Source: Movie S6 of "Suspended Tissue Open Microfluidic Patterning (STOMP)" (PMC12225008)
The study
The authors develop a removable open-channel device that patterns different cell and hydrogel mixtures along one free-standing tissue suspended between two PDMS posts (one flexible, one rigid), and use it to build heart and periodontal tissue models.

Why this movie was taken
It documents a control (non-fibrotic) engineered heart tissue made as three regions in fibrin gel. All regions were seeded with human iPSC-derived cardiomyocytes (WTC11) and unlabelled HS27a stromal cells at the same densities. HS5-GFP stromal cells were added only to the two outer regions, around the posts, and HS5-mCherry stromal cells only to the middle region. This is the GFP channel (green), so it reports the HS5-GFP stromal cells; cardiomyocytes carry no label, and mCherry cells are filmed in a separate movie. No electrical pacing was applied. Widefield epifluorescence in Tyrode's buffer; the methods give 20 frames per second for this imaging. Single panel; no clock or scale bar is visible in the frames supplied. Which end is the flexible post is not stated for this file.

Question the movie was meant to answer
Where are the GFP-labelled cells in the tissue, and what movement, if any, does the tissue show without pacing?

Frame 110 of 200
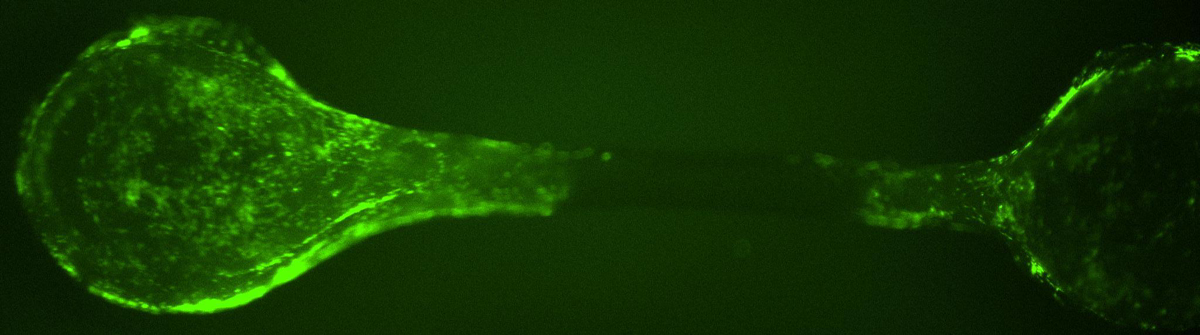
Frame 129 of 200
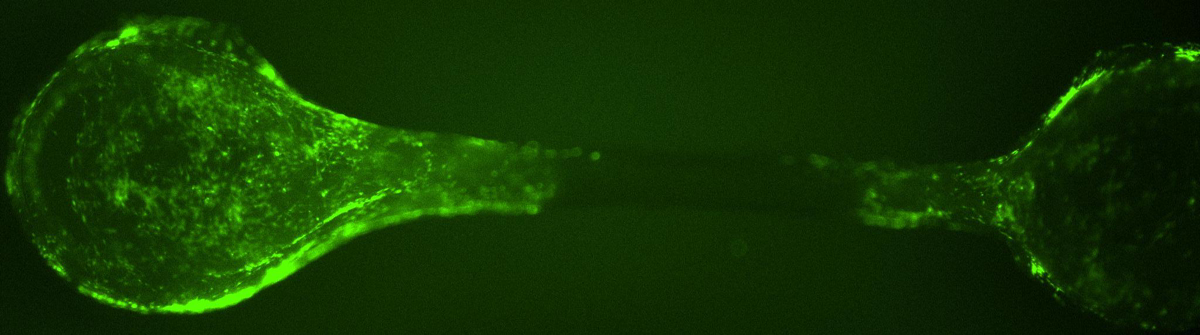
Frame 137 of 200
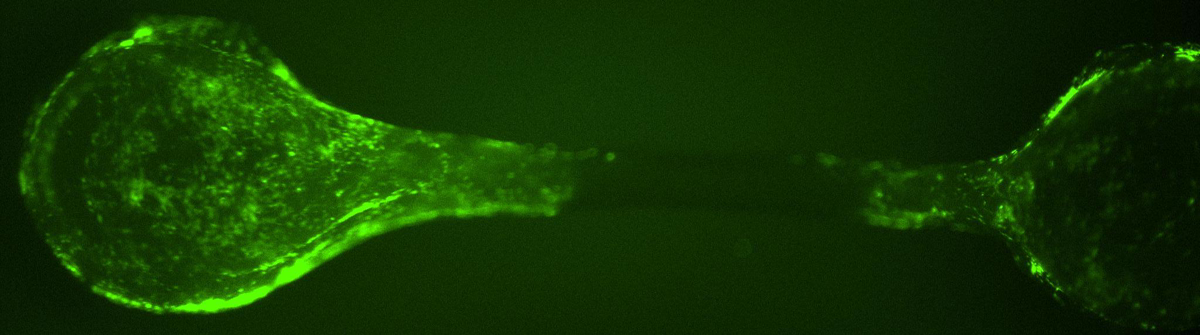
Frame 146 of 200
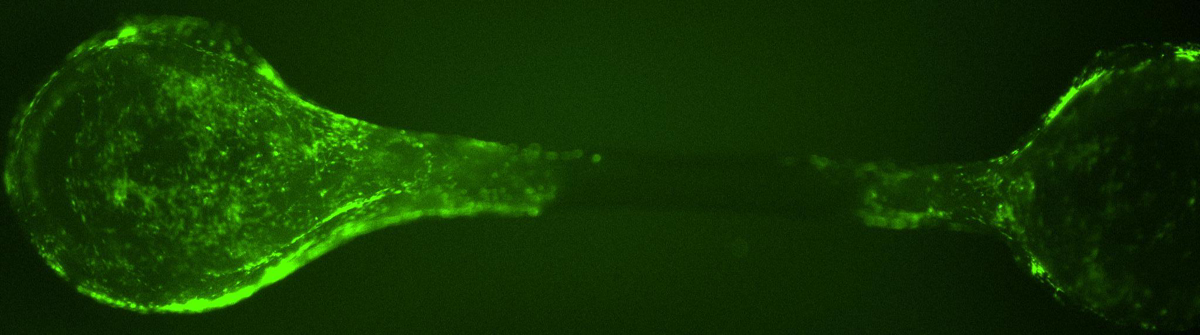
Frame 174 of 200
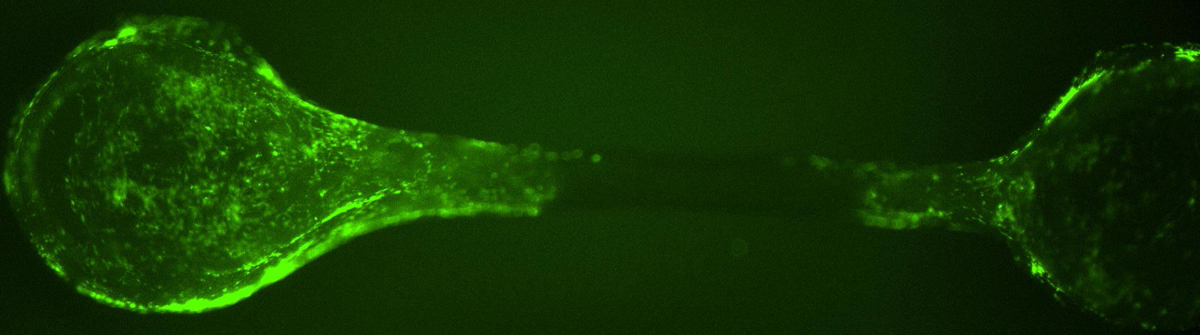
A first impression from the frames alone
One arm contracts alone for up to about 0.2 s before the fifth and seventh beats, and briefly before the sixth, stretching the resting strip. Seen (frame-by-frame notes; small in the sheets): over frames 126-129 and 176-180 the fully visible post end creeps inward by about a tenth of a full beat. Meanwhile the far end of its arm and the arm by the other post are drawn the opposite way, toward it. A shorter version appears at 150-151. Converging motion places the active shortening inside that arm and excludes stage drift. Inference: a 0.2 s lead is far longer than ordinary conduction over a strip about a centimetre long would need. The patch is therefore probably weakly coupled, or its excitation is held up before it recruits the rest. The background predicts spontaneous beating but not a local pre-beat in a control tissue with uniform cardiomyocyte seeding.

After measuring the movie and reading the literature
One arm of engineered heart tissue beats separately
In one lab-grown strip of heart tissue cast in three segments, the arm at the flexible post started contracting before the middle in 11 of 14 filmed beats and after it in 3, so the strip does not beat as one unit, although what holds the arm apart electrically was not measured.

No electrical signal was recorded, only one tissue was filmed, and no single-pour control exists, so cause is untested.

What is seen is secure. The strip pulls a flexible post on the left by about 20 px per beat. Before beats 5, 6 and 7 (3 of 3 named) the post end moves inward by 0.7-1.8 px while the arm's far end and the opposite arm are drawn toward it by 0.15-0.67 px, against rest noise of 0.03-0.13 px. The shortening lies inside the arm.

The first reader's account is incomplete. Timed by an absolute threshold, the arm leads the centre in 4 of 7 beats of this movie and trails it in 3 of 7, by as much as 10 frames, half a second; the signs hold at three thresholds. In beats 2 and 3 it peaks when the centre retains only 4-12% of its shortening. The rigid side leads the centre in 5 of 7. In the mCherry movie of apparently the same tissue, a leftward pull precedes 7 of 7 beats. Altogether the arm leads in 11 of 14 beats and trails in 3.

An order that reverses does not suit one pacemaker with one fixed path, nor an arm that is merely faster. The best reading is a separately timed arm, weakly coupled to the rest (about 75%). Whether it is an independent pacemaker locked near 1:1 or is sometimes driven late cannot be told. "Weakly coupled" was one of the reader's suggestions; a pre-beat alone is too narrow.

Where the weak link lies is less sure. In the mCherry movie the largest onset step is at x 500-560 in 7 of 7 beats by two criteria, beside the GFP-to-mCherry switch at 528-565; by a third it is there in only 4 of 7, and in this movie the change falls slightly inside the GFP arm. The other seam shows no comparable step. The seam is thus about even odds, and post-pad load or sparse muscle cells in the arm remain possible.

The paper calls these tissues syncytia because they follow 1.5 Hz pacing, plots only post output, and leaves interface coupling to later work. The nearest opened work, chick fragment pairs with delayed and sometimes reversed 1:1 beating, makes this a new case of a known kind. Mapping calcium or voltage while pacing from one end, in several tissues and single-pour controls, would settle it.

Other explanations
1. Drift, focus or duplicated frames: opposite-signed motion, nearly still rigid post, no duplicates, second channel agrees. <1%.
2. Simultaneous activation, with a faster or stronger arm stretching the centre first: the centre shortens more (about 4% against about 1%, a check, under shared load) and the order reverses in 3 of 7 S6 beats. About 5%.
3. Arm as an independent pacemaker locked near 1:1, rather than driven late through a slow link: arm interval CV 11%, centre 19%, six intervals each; cannot be separated from late retrograde drive in beats 1-3. About 35%, overlapping the best explanation.
4. Afterdepolarisation or calcium waves in the arm: could give the late contractions (beats 1-3) and slow creeps (1, 4); fits the regular S7 leads poorly. About 15%.
5. Slow conduction everywhere: centre onset spread in S7 is about 0.7 frame at a relative threshold but about 2 frames from x575 to 905 at 0.3 px, so this is less firmly excluded than I first wrote; it still does not explain the reversed order. About 4%.
6. Load from the wide post pad, or low cardiomyocyte content in the arm, rather than the seam itself: not excluded. About 30%, overlapping.
7. Stromal contraction: too fast (established knowledge). <1%.

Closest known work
Nearest opened: PMC7552607 (passages). Attached pairs of chick heart fragments beat 1:1 with a pacemaker-to-follower delay (nearly 80% of atrium-containing pairs over 33 ms) and irregular or reversed sequences when entrainment is slow. Same: two joined domains, 1:1, delay, reversal. Left as new: a human iPSC, load-bearing strip, cast in regions, with the same arm leading or trailing between beats.
PMC13710728 (opened, passages): optical mapping of human engineered heart tissue; block and delay near head-neck, confined afterdepolarisations, under drug or cryoinjury; control tissues followed pacing.
PMC6610482 (opened, passages): source-sink delay and block in patterned human iPSC monolayers at fast pacing.
PMC11888419 (opened, passages): a wounded zone is stretched while the rest contracts; not a timing shift.
Abstracts only: PMC10891142, PMC6864514, PMC7113375.

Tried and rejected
Measurements against my reading: (a) the seam location fails at a 0.5-px threshold in 3 of 7 S7 beats, and the arm's lead shrinks from 4.7 frames (15% of own peak) to a median of 2.7-3.7 at 0.3 px and 1.2-2.5 at 0.5 px, where 4 of 7 outermost-segment values are missing; (b) S6 places the timing change slightly inside the GFP arm; (c) the centre's onset spread is 0.7 or about 2 frames depending on threshold; (d) the right seam shows no comparable step; (e) S6 beats 4 and 6 start early on both sides.
Dropped: automatic S7 leads for beats 4 and 7 (9.1, 7.4 frames; relaxing baseline, variant beat). Idea that late arm contractions postpone the next beat (n=2). A velocity across the seam, since it depends on threshold. Tracking the unlabelled S6 centre (noisy) and a dust-spot control (tracker diverged).

